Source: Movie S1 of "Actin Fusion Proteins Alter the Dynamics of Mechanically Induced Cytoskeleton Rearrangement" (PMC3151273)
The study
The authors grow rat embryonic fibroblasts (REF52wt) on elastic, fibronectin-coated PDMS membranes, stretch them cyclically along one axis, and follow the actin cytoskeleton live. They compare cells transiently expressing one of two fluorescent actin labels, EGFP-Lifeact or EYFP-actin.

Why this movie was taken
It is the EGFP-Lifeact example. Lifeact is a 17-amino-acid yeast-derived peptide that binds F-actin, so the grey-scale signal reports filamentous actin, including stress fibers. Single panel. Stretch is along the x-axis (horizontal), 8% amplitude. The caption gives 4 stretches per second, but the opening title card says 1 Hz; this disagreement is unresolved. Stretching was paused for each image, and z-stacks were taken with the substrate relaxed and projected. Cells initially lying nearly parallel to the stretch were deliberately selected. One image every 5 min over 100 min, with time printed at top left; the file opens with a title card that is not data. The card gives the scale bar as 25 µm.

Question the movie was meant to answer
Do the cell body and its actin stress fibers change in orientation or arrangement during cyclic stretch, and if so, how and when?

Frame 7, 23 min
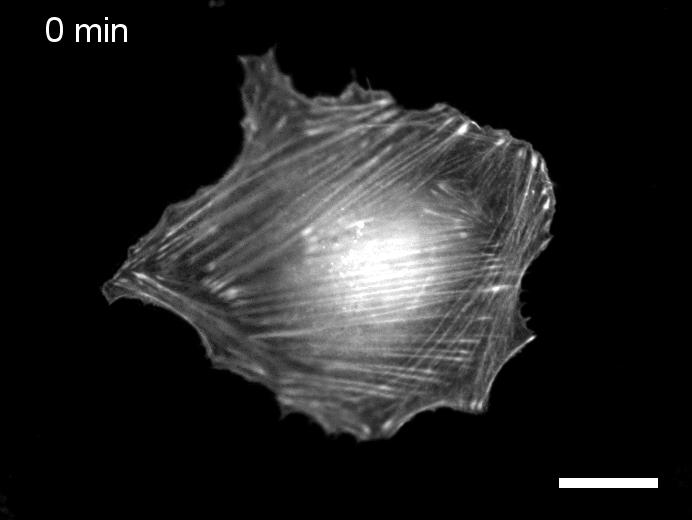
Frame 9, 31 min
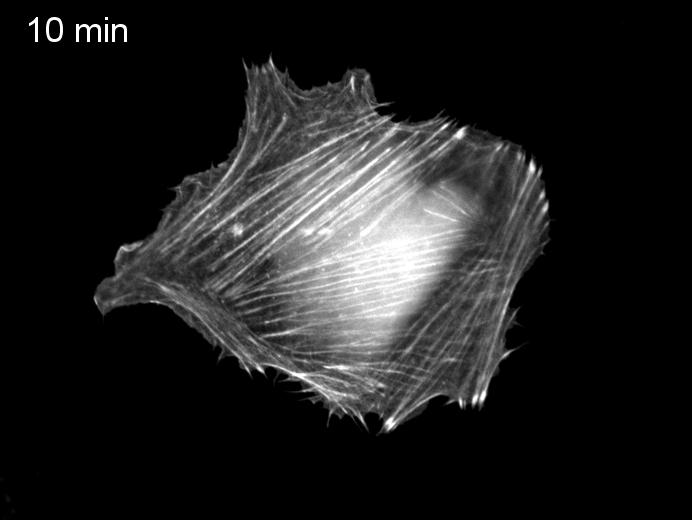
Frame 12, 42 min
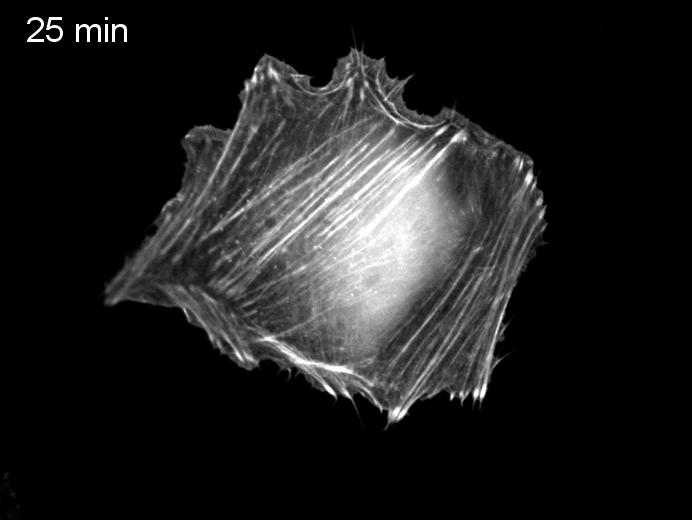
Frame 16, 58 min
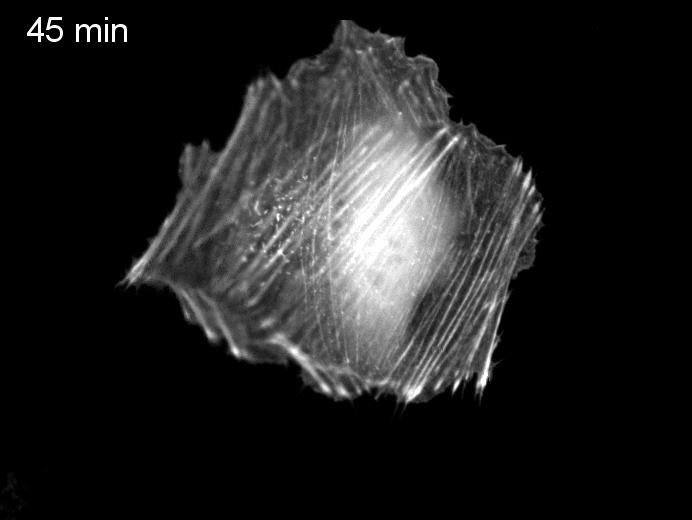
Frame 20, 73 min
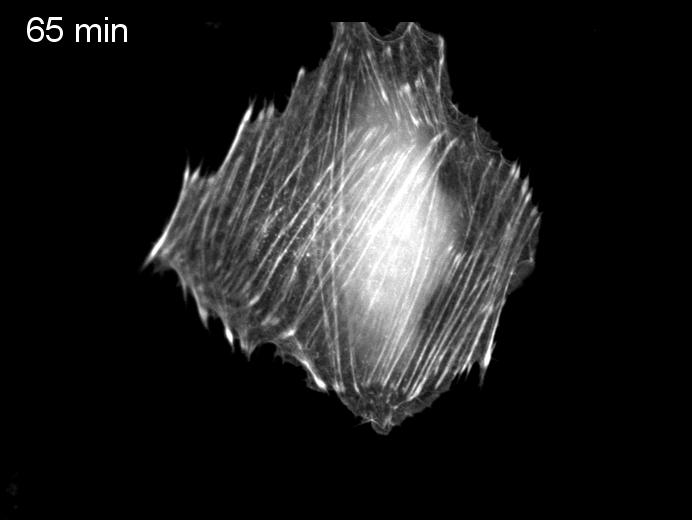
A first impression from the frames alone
Near-parallel fibers may be swept into the edge bundle, not only dismantled. Seen: while near-parallel fibers below the nucleus disappear (10-25 min on the frame clock), a thick F-actin bundle condenses along the lower edge at a shallow angle to the stretch. At 10-15 min, bowed fibers curve into it. It stays bright to about 35 min, although shallow fibers elsewhere are vanishing. Inference: some fibers may lose or slide their anchors, move sideways and zip into the edge, so part of the 'loss in place' could be lateral transport. A free-edge bundle bearing line tension could also follow substrate strain less closely, which would explain why it outlasts other shallow fibers. The notes call it an exception but do not link it to the missing fibers.

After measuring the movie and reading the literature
Retracting edge meets fibers, forming one bundle
In one stretched fibroblast the lower edge pulls in by 5 to 9 micrometers within 20 minutes while a bright actin bundle forms around an inner fiber that hardly moves, and the fibers just under the nucleus fade roughly where they are rather than visibly sliding to the edge.

This is one event in one cell. The deciding tests, marked actin at short intervals and an unstretched control, cannot be run on these movies.

The first reader saw near-parallel fibers below the nucleus vanish while a thick bundle condensed along the lower margin, and asked whether they had been swept into the edge. The sequence is real. Shallow-oriented signal below the nucleus falls from 0.86 to 0.32 of gradient energy between 5 and 25 min, and just to the right from 0.65 to 0.04. The bundle keeps 0.65 at 25 min and 0.39 at 35 min. Its ridge signal more than doubles by 25 min, with some saturation, and drops after 35 min.

The proposed direction is not what most measurements show. The edge comes in: from 5 to 25 min it retracts in 14 of 14 columns, by 21-37 px, or 5-9 µm. The bundle core, traced back from 25 to 5 min, moves 3 px or less in 9 of 14 columns. Fibers just under the nucleus shift by no more than one pixel in 14 of 15 usable comparisons while they fade; an imposed 8 px shift was recovered in 13 of 15. Signal lost there is under half of what the bundle gained, although contrast rescaling makes this a rough comparison.

Several results go against a clean account. Core tracing is only moderately specific, since up to 48% of arbitrary starting heights also give a stationary chain. Two columns could not be traced, one moved 7 px outward, and two moved 4-6 px inward. A ridge farther left changed by 6 px outward. Matching failed at x 365 and in the lower band. So some outward transport, mainly on the left arm, is not excluded.

I favor a retracting margin bringing its own fibers onto a near-stationary inner fiber. Retraction and fading are seen; physical joining is inferred. Local assembly on the inner fiber remains a serious alternative. Contractility, stretch dependence and line tension are untested.

The source already names fusion of stretch-parallel fibers for this movie. Its Fig. 2A shows the bundle without comment; Fig. 1 is static and Fig. 3 plots mean angles. The EYFP-actin movie shows interior fusion but no such edge event, 0 of 1. Fusion during inward flow of arcs and early retraction under stretch are known, as is persistence of peripheral fibers. What remains is a modest correction of direction.

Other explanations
1. First reader's version, sub-nuclear fibers slide outward into the edge (about 12% as main route). For: they vanish as the bundle brightens; bowed fibers touch it; outward changes of 6-7 px at x 270 and 286 on the left arm. Against: usable matches show no outward slide (14 of 15); ridge signal lost from the sub-nuclear band (about 5.9k) is under half of the bundle-band gain (about 15.6k), though rescaling makes this no true mass balance. A minor share is not excluded, especially on the left arm and at x 365.
2. New assembly or tension-driven thickening of the stationary fiber (about 20% as main cause). For: core brightens in place; Lifeact cannot tell new from gathered actin. Against: inward convergence of outer ridges visible just before; total ridge signal roughly constant (63k to 65k, peak 73k).
3. Drift, focus or scaling artefact (about 3%). For: first frame soft, contrast rescaled. Against: changes are local and last many frames.
Stretch-independent retraction cannot be separated from stretch-driven retraction; this concerns cause, not the movement.

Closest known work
Nearest: PMC3151273 (source, opened in full): same movie, reports fusion of near-parallel fibers; no account of the edge or of direction.
PMC4714978 (opened, passages): arcs fuse laterally while flowing toward the center into thick contractile bundles in U2OS cells. Same: inward movement with lateral fusion. Differs: no cyclic stretch; arcs, not a collapsing margin meeting an existing fiber.
PMC2930005 (opened, passages): U2OS cells retract to about 80% of area within 5 min of 1 Hz equibiaxial stretch. Differs: equibiaxial; no bundle fusion in the passages read.
PMC8292395 (opened, passages): stretched epithelial cells retract on relaxation, then extend transversely. Differs: passages read do not follow fibers.
PMC7596055 (opened, passages): peripheral fibers rise slightly while dorsal fibers and arcs fall after 2 h of 10-15% cyclic stretch. Differs: no fusion event in the passages read.
Left as new: only the direction (edge comes in to a near-stationary fiber) and the bundle's 15-20 min longer persistence, in one event.

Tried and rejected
Whole-frame drift: rejected. First registration script failed on an argument and was replaced. Band matching at x 365 and in the lower band was inconsistent and is not used as support. Core back-tracing was checked against arbitrary starting heights and is only moderately specific. A strict actin balance was dropped: frames are rescaled, saturated and projected, and total raw intensity in the region falls as its area shrinks.

